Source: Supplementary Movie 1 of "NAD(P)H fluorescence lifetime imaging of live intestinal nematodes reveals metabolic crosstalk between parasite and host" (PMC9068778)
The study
The authors infect C57Bl/6 mice with the natural gut parasite Heligmosomoides polygyrus, explant the duodenum, cut it open to expose the luminal side, and use two-photon microscopy, including NAD(P)H fluorescence lifetime imaging, to study metabolism in worm and host tissue. Imaging is done 6 to 14 days after infection, at 37 °C in medium.

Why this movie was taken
It goes with the part of the study on live worms in the gut, before their metabolism is measured. It is an intensity recording, not a lifetime map. It films an adult male H. polygyrus in the intestinal lumen. Blue and green are endogenous (unlabelled) fluorescence of the nematode; a related figure says host villi also appear in these colours. Red is mucus labelled with the lipophilic dye BODIPY1. Excitation for the related figure was 920 nm. Single panel, 500 x 500 µm; scale bar 250 µm. The legend says one image every 2 s, but the printed clock runs 0 to 119 s over 120 frames, about 1 s per frame. Structures are not labelled in the frames; the day of infection is not stated.

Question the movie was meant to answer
What, if anything, does an adult worm do in the gut lumen over about two minutes, and how does it relate to the surrounding mucus?

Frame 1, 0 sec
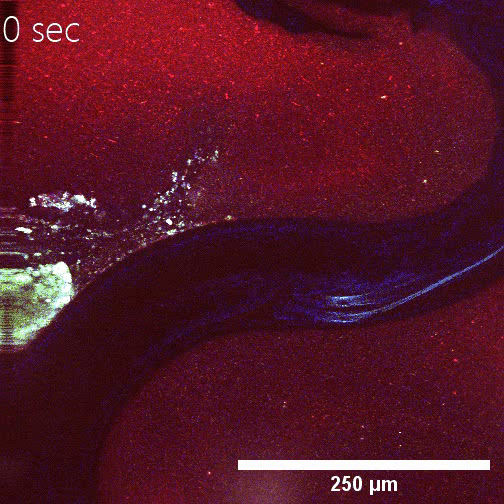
An adult male *Heligmosomoides polygyrus* lies in the opened duodenal lumen, embedded in host mucus. In nematodes generally, longitudinal body-wall muscles work against a pressurised body cavity and a flexible cuticle. This species rests tightly coiled and is thought to stretch actively against that coil by local contractions (in vitro work, PMC11461085). Adults are known to coil around villi and to feed on host intestinal tissue (PMC3496515). The movie asks whether the worm still moves in the explant at 37 °C, and whether the mucus holds it, yields to it or is carried along.

The worm is now in a sinuous posture, its body about 100 µm across and bending around a pool of BODIPY1-labelled mucus. Across the pool, a thin lobe with a rounded knob and a fine tapering edge closely resembles the copulatory bursa at a male's tail, perhaps this worm's own. The mucus stops sharply at the cuticle and the interior is largely free of label, so the worm displaces mucus rather than visibly taking up the dye. Weak endogenous fluorescence fills the body; the brighter, fine longitudinal streaks are perhaps cuticular ridges, muscle or the male's long spicules. The strongly fluorescent granular mass against its flank could be a villus tip or shed cells and gut contents. One frame cannot show whether this posture is held or is part of a movement.

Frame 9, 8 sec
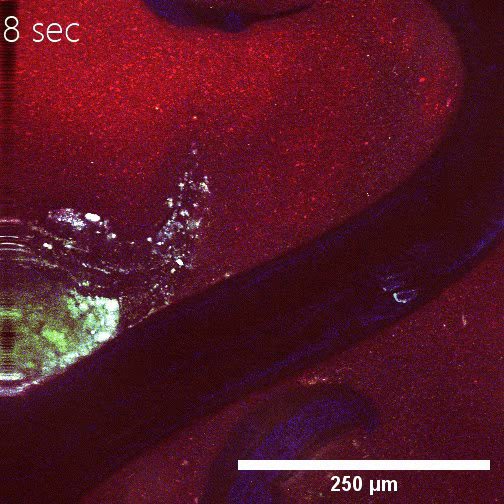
The worm is alive and actively changing posture. Within 8 s it flattens the S-bend beside the granular mass into a nearly straight diagonal, mostly by about 5 s, while the bend farther along shifts inward, by some 50-60 µm next to the straightened stretch but only about 15 µm at its far part. Such a redistribution of curvature suggests muscle on the inside of the old bend relaxing as the opposite band shortens, though the muscle itself is not resolved.

The mucus yields: the pool changes shape with the worm, and labelled mucus fills vacated space without a visible gap. The fluorescent mass advances about 50 µm along the flank as a coherent body with a rim of rounded units, which favours a villus tip over loose debris. It may be following the worm or moving with gut contraction.

From about 3 s a narrower, hooked body appears and curls tighter. It tapers to a plain tip without a bursa, so it is perhaps this worm's head end or another worm. The long streaks shrink to short curved outlines, so the body has probably rolled or shifted in depth.

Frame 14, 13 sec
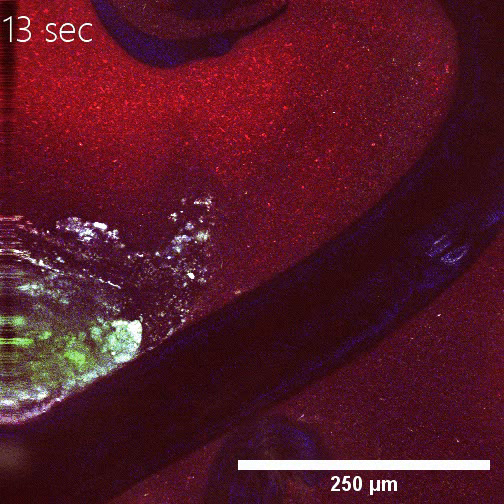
The worm now seems to slide along its own curved track rather than re-bend. The paired curved outlines inside its body travel about 60 µm along the body axis in 5 s, fairly steadily after a slow first second, while the bend largely keeps its shape and the straight stretch shifts sideways by only 15-20 µm. A wave of bending passed along the body could do this, but isolated adults of this species stretch and coil without a regular wave (PMC11461085), so local lengthening and shortening is as likely. Shifting of an internal organ could also move these outlines.

The fluorescent mass advances the same way along the flank, but only about 30 µm, and nearby particles even less. That suggests drag with slippage at the cuticle, probably lubricated by mucus, although gut contraction is not excluded.

Meanwhile the hooked body withdraws and fades, probably leaving the focal plane. From across the pool, the knobbed lobe pushes into the labelled mucus, now clearly a thin curved wall around a mucus-filled hollow, as expected of a male's copulatory bursa. If it belongs to this worm, the slide toward that end is tail-first; the connection lies outside the field.

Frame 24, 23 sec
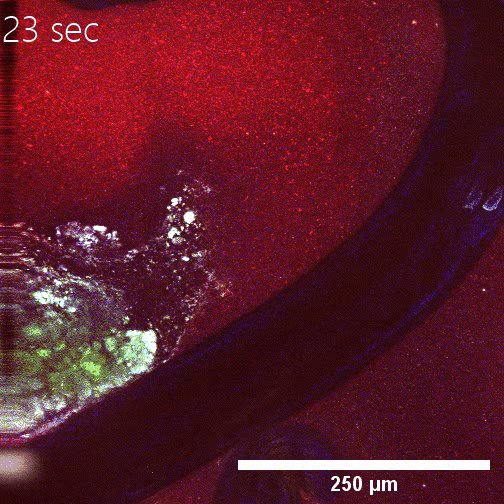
The worm's slide slows almost to a stop, and it bends again. The paired outlines inside its body travel about 60 µm farther toward the bend but barely move after about 20 s. Over the interval, the straight stretch bows 15-20 µm outward while the bend shifts inward, making one smoother arc. Longitudinal muscle on the concave side is probably shortening as the opposite band lengthens.

The fluorescent mass follows the retreating flank, moving about 20 µm mainly toward the worm rather than along it. Simple drag therefore no longer explains its motion; it may be filling vacated space or be pushed by tissue behind it. Its rounded units stay together, again favouring a villus tip, though no blood vessel or stroma is identifiable.

The bursa-like lobe presses slightly deeper until about 17 s, then withdraws about 60 µm by 23 s, and labelled mucus closes behind it. Some particles drift that way while a nearby cluster stays put, suggesting local mucus flow rather than a shift of the whole explant.

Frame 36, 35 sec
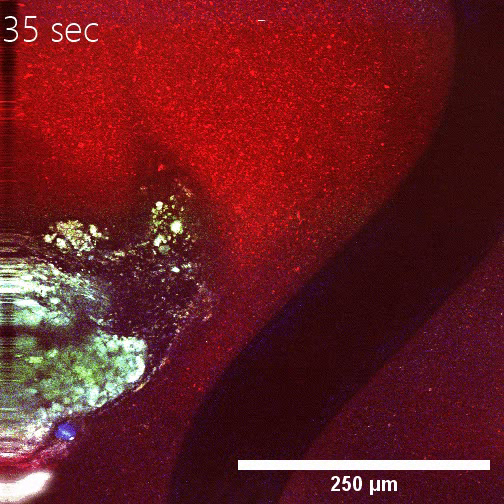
The worm first finishes its slow bend, then abruptly lifts away from the fluorescent mass. Until about 29 s the straight stretch bows another 15-20 µm outward and the bend creeps inward by as much; both reverse over the next 3-4 s. The lower flank starts to come clear by 34 s and swings some 60-70 µm in the following second, reversing curvature and restoring an S-shape, while the arc around the mucus pool moves much less. Longitudinal muscle on the side away from the mass probably shortened as the opposite band relaxed, so this is a fast local bend after slow preparation.

Labelled mucus fills the new space within about 1-2 s, showing that it flows readily and does not hold the worm. The mass moves with the worm at first, then slips back about 15 µm along the flank between 27 and 32 s, more than the neighbouring clusters. As the worm lifts it shifts about 10 µm toward it, then starts back, as if briefly pulled. That weakens the earlier idea that the mass simply fills vacated space and fits yielding, anchored tissue such as a villus. An 18 µm rounded body becomes distinct at its base, perhaps a cell coming into focus. The clusters' altered channel balance accompanies a field-wide loss of one signal, so it need not mean a metabolic change.

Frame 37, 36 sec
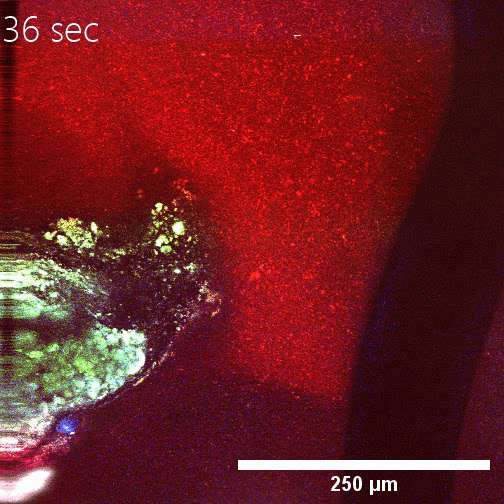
The worm's bend away from the fluorescent mass continues and becomes the fastest movement so far. In about 1 s the stretch beside the mass swings roughly 150 µm farther out, while the body at the far end of the mucus pool hardly moves and acts like a hinge. The arc around the pool opens, leaving a shallow S, so pool-side longitudinal muscle probably relaxed as the opposite band shortened. Because this species rests coiled and stretches against that tension (PMC11461085), simple recoil should tighten the arc, so active straightening is likelier; a pull from a part outside the field could contribute.

Strongly labelled mucus advances about 100 µm into the vacated space, probably drawn in behind the worm. It ends at a fairly sharp front against weakly labelled material, so the space is refilled by two poorly mixed layers, perhaps mucus and more dilute luminal fluid.

The mass does not go with the worm: it slips about 7 µm the other way, and its neighbouring clusters shift less. This large swing further supports anchored tissue, or at least one not coupled to the worm.

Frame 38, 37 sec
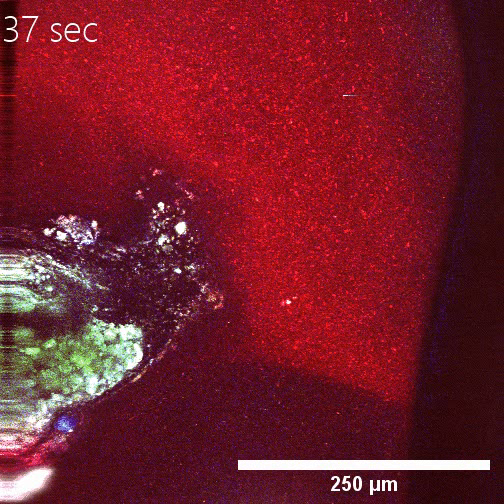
The worm is still swinging away from the fluorescent mass, but more slowly. In this second, the stretch beside the mass moves about another 55-65 µm, against roughly 150 µm in the second before, while the flank at the far end of the pool shifts only 10-15 µm, so the hinge holds. The shallow S in view opens into one gentle arc, and the outer flank largely leaves the field. The driving muscle is probably nearing the end of its shortening, or stiffening cuticle, the pull of the resting coil and fluid drag are slowing the bend.

Labelled mucus stays against the retreating cuticle. Its front extends sideways with the worm but remains sharp, and a speck inside, if it is the same one, drifts about 40 µm toward the worm. This supports mucus being drawn in as a coherent layer, with little mixing.

The mass slips about 5 µm farther back, away from the worm, as it has since the flank came clear, and the clusters move no more than that. The clusters' channel balance returns to normal within 1 s, which further argues for a detection shift over metabolism.

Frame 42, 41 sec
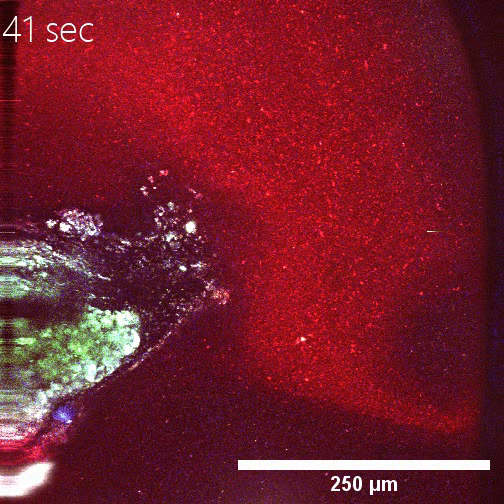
The worm's swing away from the mass slows smoothly, almost to a stop. The lower flank retreats about 35 µm in the first second, then roughly 17, 10 and only 1-3 µm, while the hinge end moves roughly 10 µm in all. Roughly halving each second fits muscle force coming into balance with the stretched body and viscous mucus; neither force is measured here.

The mucus keeps flowing after the flank slows. A speck first drifts about 20 µm toward the worm, then turns and travels some 30 µm alongside it as the mucus front advances. Viscous mucus should not coast, so something probably still drives it: worm movement out of view, mucus recoil or gut movement.

From about 39 s a weakly labelled pocket opens between mucus and worm, leaving a narrow labelled tongue reaching the cuticle. Specks inside suggest fluid, perhaps drawn from another depth, so mucus no longer fills the whole vacated space.

The mass keeps slipping back, about 14 µm in these 4 s, with the rounded body at its base moving about 9 µm, while the nearest outer clusters drift some 8 µm the opposite way. Stretched tissue relaxing, or villus or gut-wall contraction, explains this better than drag by the worm or mucus.

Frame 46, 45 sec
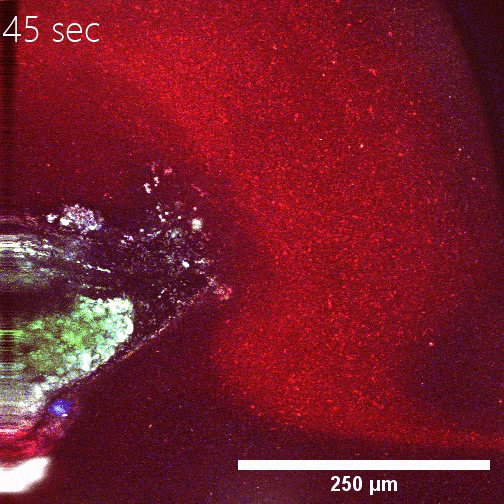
The worm's swing picks up again after nearly stopping. The lower flank retreats about 5 µm in the first second and 10-15 µm in the next, and has left the field by 44 s, while the upper, hinge end stays nearly fixed. A renewed speed-up does not fit settling alone, so further muscle shortening or a pull from the body out of view is likelier.

The mucus is still flowing. Its front advances about 30 µm into the vacated space and broadens back beneath the mass, while weakly labelled material follows behind it above the mass. A speck in the weakly labelled pocket drifts steadily beside the worm at about 12 µm per second, so fluid and mucus travel together with little visible mixing. The retreating worm probably keeps drawing both along.

The mass slips another 13 µm away from the worm, making about 40 µm since the flank came clear at 34 s, and its base moves less than its tip. The outer clusters instead move slightly toward the worm. Compressed tissue should have rebounded toward the worm, so a villus contracting, or stretched tissue drawing back, fits better, with the clusters in loosely attached mucus or debris.

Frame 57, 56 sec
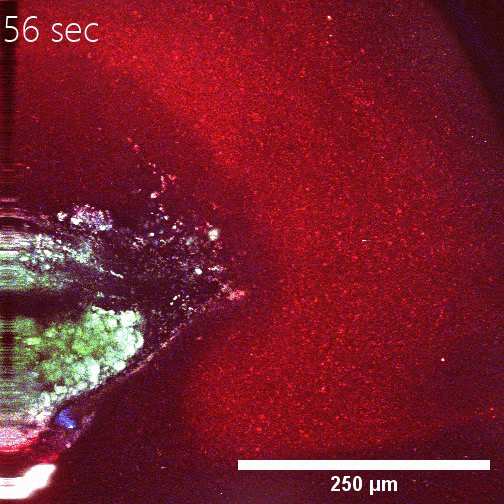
The worm has paused its large movements, although it is not fully still: its remaining visible flank tilts, the lower part retreating about 20 µm while the upper part creeps slightly inward. Part of the body out of view may still be adjusting its bend.

The mucus relaxes into the vacated space. Its front spreads beneath the mass by about 25 µm by 54 s, fastest at first, and the weakly labelled pocket beside the worm fills while its edges blur. This looks like viscous flow dying away after the swing, with some mixing or material entering from another depth.

The particle clusters drift about 10 µm toward the retreating worm while the mass stays fixed, supporting loosely attached mucus or debris drawn by the flow. Between 54 and 56 s the mass, the rounded body at its base and the bright material below shift together by about 15 µm, and granular tissue alongside sharpens. The clusters follow less. Anchored tissue probably moves as a unit here, through gut or villus contraction or an unseen push from the worm.

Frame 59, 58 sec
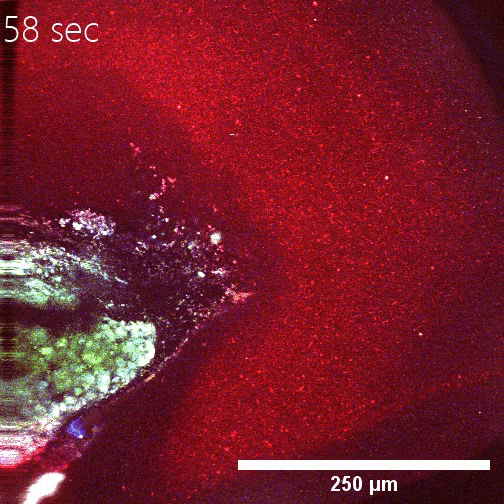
The host tissue is still moving as a unit, but slowing. The fluorescent mass, the rounded body at its base and the bright material below advance together by about 9 µm in the first second and 4-5 µm in the next. The particle clusters move only 5-7 µm in all, and the farthest strand hardly at all, as loosely attached mucus or debris would. Gut-wall or villus contraction is the likelier driver, because the tissue moves against the mucus drift.

The mucus is being pushed again, from the side where the lower flank left view. A dark, weakly labelled region advances there by about 35 µm, and a speck in front of it, if it is the same one, drifts a similar distance inward. Meanwhile the mucus front beneath the mass spreads a further 30-50 µm. Probably the worm is swinging back and squeezing mucus aside, ending the pause, although the region lacks a clear cuticle and could be dilute fluid. The upper flank barely moves.

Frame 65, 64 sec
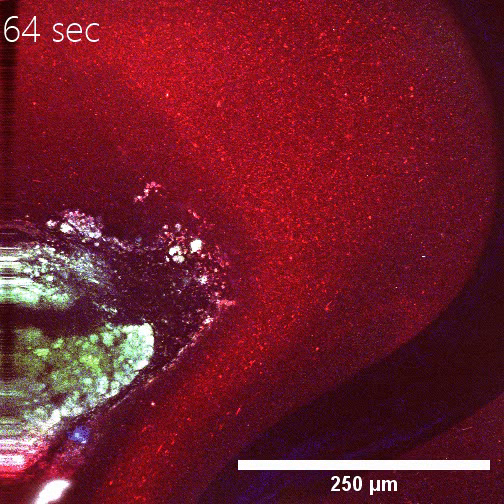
The worm is swinging back, ending the pause. By about 62 s its cuticle clearly re-enters on the side where the lower flank had left. It first advances at roughly 20 µm per second, then some 50 µm in the last second. This restores an S-shaped bend around the mucus pool, with the body about 100 µm wide and labelled mucus on its far side. The upper flank only tilts by 10-20 µm, so the hinge still roughly holds. Pool-side longitudinal muscle is probably shortening again; return toward the resting coil could help, but the speeding up argues against passive settling alone.

The dark region I noted at 58 s was mostly weakly labelled fluid driven ahead of the worm, with the cuticle behind it. The advancing body squeezes the mucus into a narrowing channel beneath the mass, where its edge moves 50-70 µm toward the tissue and specks appear drawn out along the channel, consistent with flow or shear.

The particle clusters are pushed back 15-20 µm toward the tissue. The mass instead slips back about 5 µm in the first second and then creeps some 9 µm toward the narrowing channel, so it is not yet pushed by the worm. This again fits loose debris in mucus beside tissue, probably a villus, that moves on its own attachment.

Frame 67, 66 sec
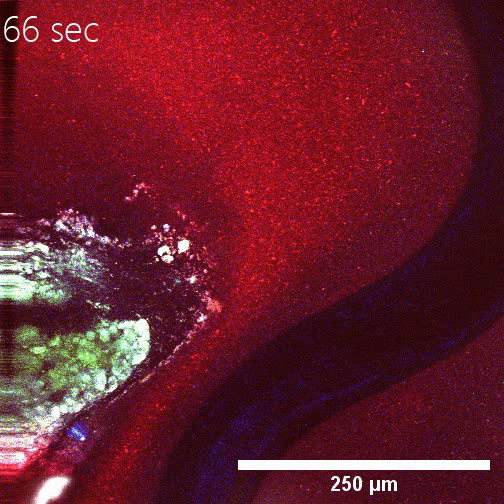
The worm continues its swing toward the tissue but is losing speed. The stretch facing the mass advances roughly 40-45 µm in the first second and 30-35 µm in the next, after about 50 µm in the second before. The bend at the far side of the mucus pool moves inward by only some 20 µm and tightens, deepening the S. This again fits pool-side longitudinal muscle shortening there, while the body beyond curves the opposite way. The slowing could mean the muscle is nearing full shortening, or that mucus resists more as its channel narrows.

Labelled mucus stays between cuticle and tissue, but the gap at the cluster tip falls to about 50 µm, roughly half its earlier width. The clusters and the farthest strand are pushed back together by about 10-15 µm, while the mass retreats only 4-5 µm. Because the cuticle touches none of them in this plane, the mucus probably transmits the push, moving loose debris more readily than the probably anchored tissue.

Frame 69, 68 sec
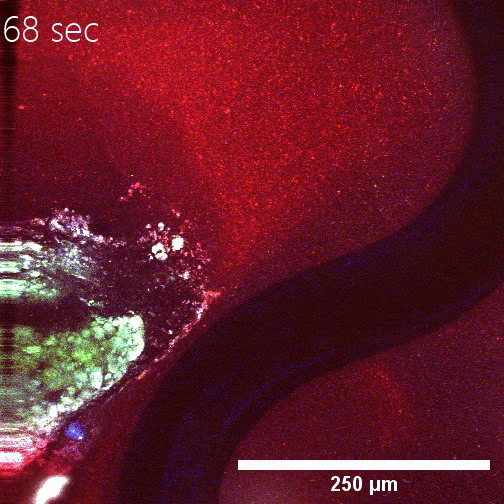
The worm keeps pressing toward the tissue at a steady pace, roughly 23 µm per second, slower than the 30 µm of the second before but no longer losing speed. The bend across the mucus pool moves inward again and the S tightens, so pool-side longitudinal muscle there is probably still shortening, perhaps helped by the body's tendency to coil, against growing resistance.

The mucus channel beside the cluster tip narrows from about 50 to 15-25 µm. Its bright specks disappear and the BODIPY1 signal there dims, so labelled mucus is probably squeezed along the channel or out of this plane, leaving a thinner layer that may still lubricate the cuticle. Behind the worm, a faint labelled arc appears, perhaps mucus drawn into its wake.

The cluster tip nearest the worm is displaced about 10 µm and drawn into a point. The other clusters and the mass retreat together by only 5-6 µm. Previously the mass lagged; now the thin layer probably passes the push to the tissue as well, still without clear contact in this plane.

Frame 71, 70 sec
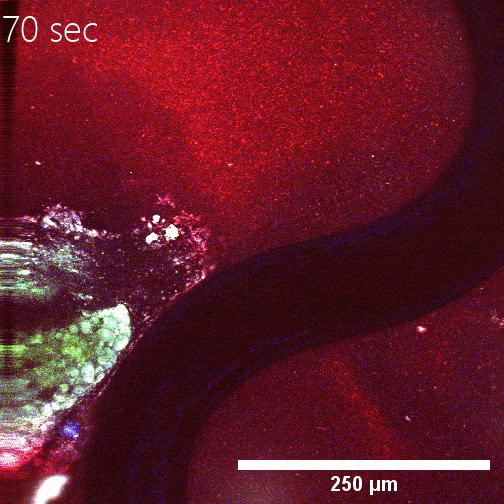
The worm now presses on the host tissue almost directly. Its flank advances about 23 µm, then 17-18 µm per second, beginning to slow as the gap closes, while the hinge beyond the mucus pool barely moves. Pool-side longitudinal muscle is probably still shortening against the tissue's resistance. The gap to the mass's tip falls from about 40 µm to 10 µm or less, leaving a thin labelled strand that may be a lubricating mucus film or debris smeared along the cuticle.

The mass's tip yields by about 5 µm, then 10 µm, and tapers along the worm. The clusters are pushed back by a similar 13 µm, but the rounded body at the mass's base moves only about 5 µm. A tip that moves farther than its base suggests bending on an anchorage, strengthening the villus reading. Earlier the loose debris moved most; the tip now moves as far, because the force reaches the tissue itself.

Behind the worm, the labelled arc lengthens and specks drift after the body, supporting inflow into its wake.

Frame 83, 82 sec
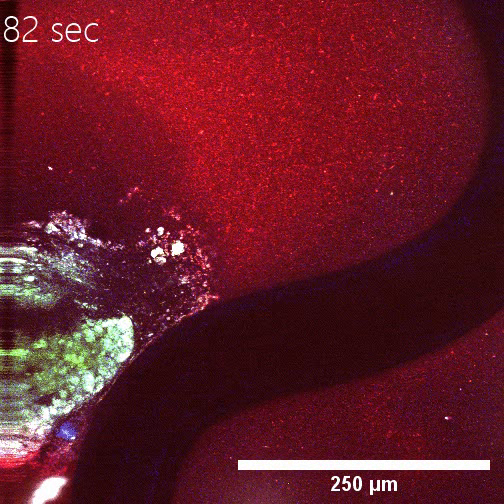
The worm finishes its push and eases off, and the host tissue springs back. Until about 74 s the flank near the cluster tip advances another 20 µm or so. It then reverses, retreating roughly 12, 24, 16 and finally 3 µm in successive two-second steps. Pool-side longitudinal muscle probably relaxes as the opposite band shortens, although recoil of the compressed tissue could help. The lower stretch keeps pushing until about 76 s, by some 15 µm, and then gives back only 5-10 µm, while the bend beyond the pool moves outward by some 15 µm. Curvature is therefore redistributed and the hinge is not fixed.

The mass's tip is pushed about 15 µm farther, then follows the retreating flank back by some 25 µm. Its base moves and returns only about 12 µm. This two-way, worm-timed movement supports elastic, anchored tissue such as a villus; sticky mucus pulling it along is also possible. Compared with its position at 68 s, recovery is incomplete, probably because the worm still leans on it.

Labelled mucus follows the retreating cuticle without a visible gap. Behind the worm, the labelled arc fades as the body advances.

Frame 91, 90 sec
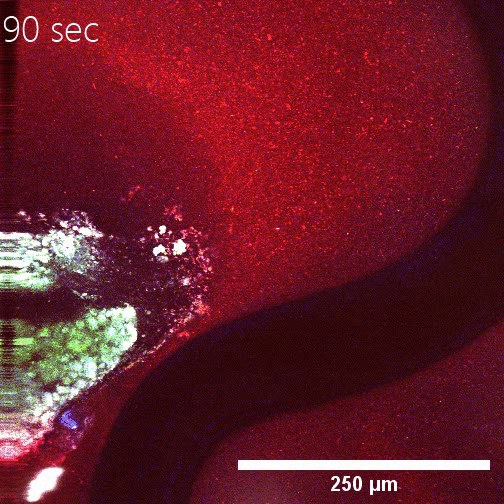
The worm first holds against the tissue, then peels away. Until about 86 s its flank creeps only a few micrometres. A gap then opens at the base of the mass, beside the rounded body, and runs up to the cluster tip by 90 s, when it is roughly 25-30 µm wide. The stretch around the far side of the pool hardly moves, so the bend is again local. Longitudinal muscle on the side away from the tissue is probably shortening as the pool-side band relaxes.

Labelled mucus fills the gap as it opens, while the thin strand stays on the tissue, so it is tissue-side mucus or debris rather than a coat on the cuticle.

The mass's tip drifts about 8 µm after the worm, then in the last second the mass and rounded body jump some 10 µm away from it; the loose clusters barely move. Compressed tissue should rebound toward the worm, so my earlier explanation that leaning limited its recovery looks doubtful. A sticky mucus tether letting go fits better, although gut-wall or villus contraction could also do this.

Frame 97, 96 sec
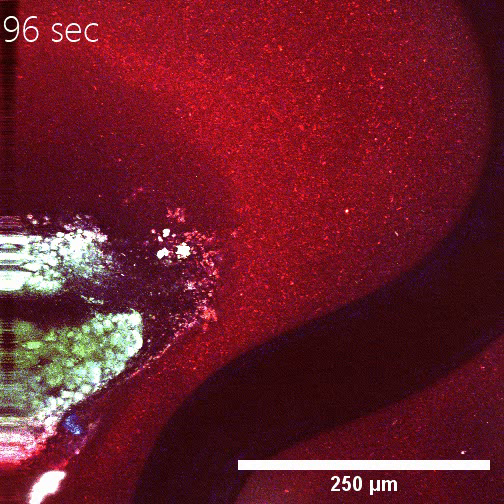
The worm keeps peeling away from the host tissue at a steady pace. After a slow first second, the stretch nearest the rounded body retreats by roughly 7-9 µm per second, about 40-45 µm in all. The retreat shrinks along the body to almost nothing at the far side of the pool, so the hinge holds. Such a sustained, even bend suggests continuing shortening of longitudinal muscle on the side away from the tissue, rather than a quick recoil dying away.

The channel at the cluster tip widens from about 20-25 to 45 µm, and BODIPY1-labelled mucus fills it without a visible gap. The thin strand stays with the tissue.

The mass, rounded body and clusters drift back toward the worm by about 5-8 µm, mostly after 92 s. Because they nearly undo the jump seen at 90 s with no strand reaching the cuticle, the tether-release explanation I favoured looks weaker. Gut-wall or villus contraction followed by relaxation is likelier, though inflowing mucus could also draw the tissue along.

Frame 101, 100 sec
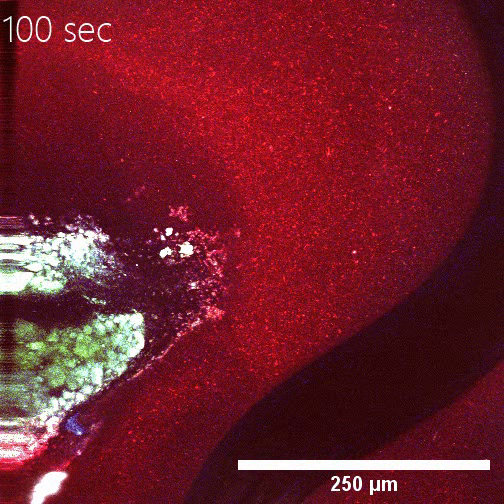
The worm carries on peeling away from the host tissue and speeds up slightly, with no sign of settling. The stretch beside the cluster tip retreats another 45 µm or so in 4 s, about 11 µm per second. The retreat falls to about 20 µm farther along and a few micrometres at the hinge. The lower curve flattens, so the S is opening as at 35-37 s, but about ten times more slowly. A sustained slow stroke favours graded shortening of longitudinal muscle on the side away from the tissue over recoil, although pull from the unseen body remains possible.

BODIPY1-labelled mucus fills the channel, which widens from about 45 to 85 µm at the cluster tip. A speck in the pool travels some 40 µm toward the widening channel, quickening with the worm, so mucus is probably drawn in behind the cuticle.

The outer cluster edge spreads 5-8 µm outward, while the mass moves only 2-3 µm. This graded response fits loose debris drawn by mucus better than a contraction of the whole villus, although the clusters do not follow the speck's direction exactly.

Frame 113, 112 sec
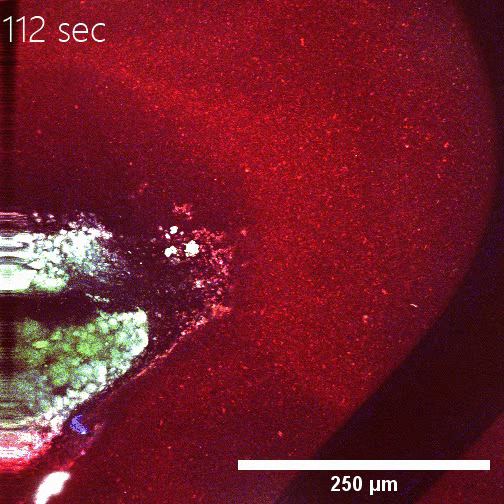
The worm's slow swing away from the host tissue continues and then nearly stalls. The lower flank retreats at about 10 µm per second, then a steady 7, and slows to 3-4 in the last two seconds, while the far side of the pool barely moves. The S opens into one gentle arc, its pool-side radius growing from roughly 210 to 270 µm. Longitudinal muscle on the side away from the tissue is probably shortening less or being balanced by the opposite band and the body's tendency to coil. A sustained pace followed by slowing fits graded contraction, though pull from the unseen body remains possible.

Mucus refills the channel, now about 155 µm wide at the cluster tip. A speck near the cuticle slows with the worm, but one in the pool keeps drifting at about 5 µm per second, so flow farther away has another driver or lags. Weakly labelled material borders the brighter pool in the vacated space, again suggesting limited mixing.

The mass and clusters shift together by about 5 µm, mainly toward the worm. This weakens my 100 s view that only loose debris was following, and suggests slight tissue movement or shared mucus drag.

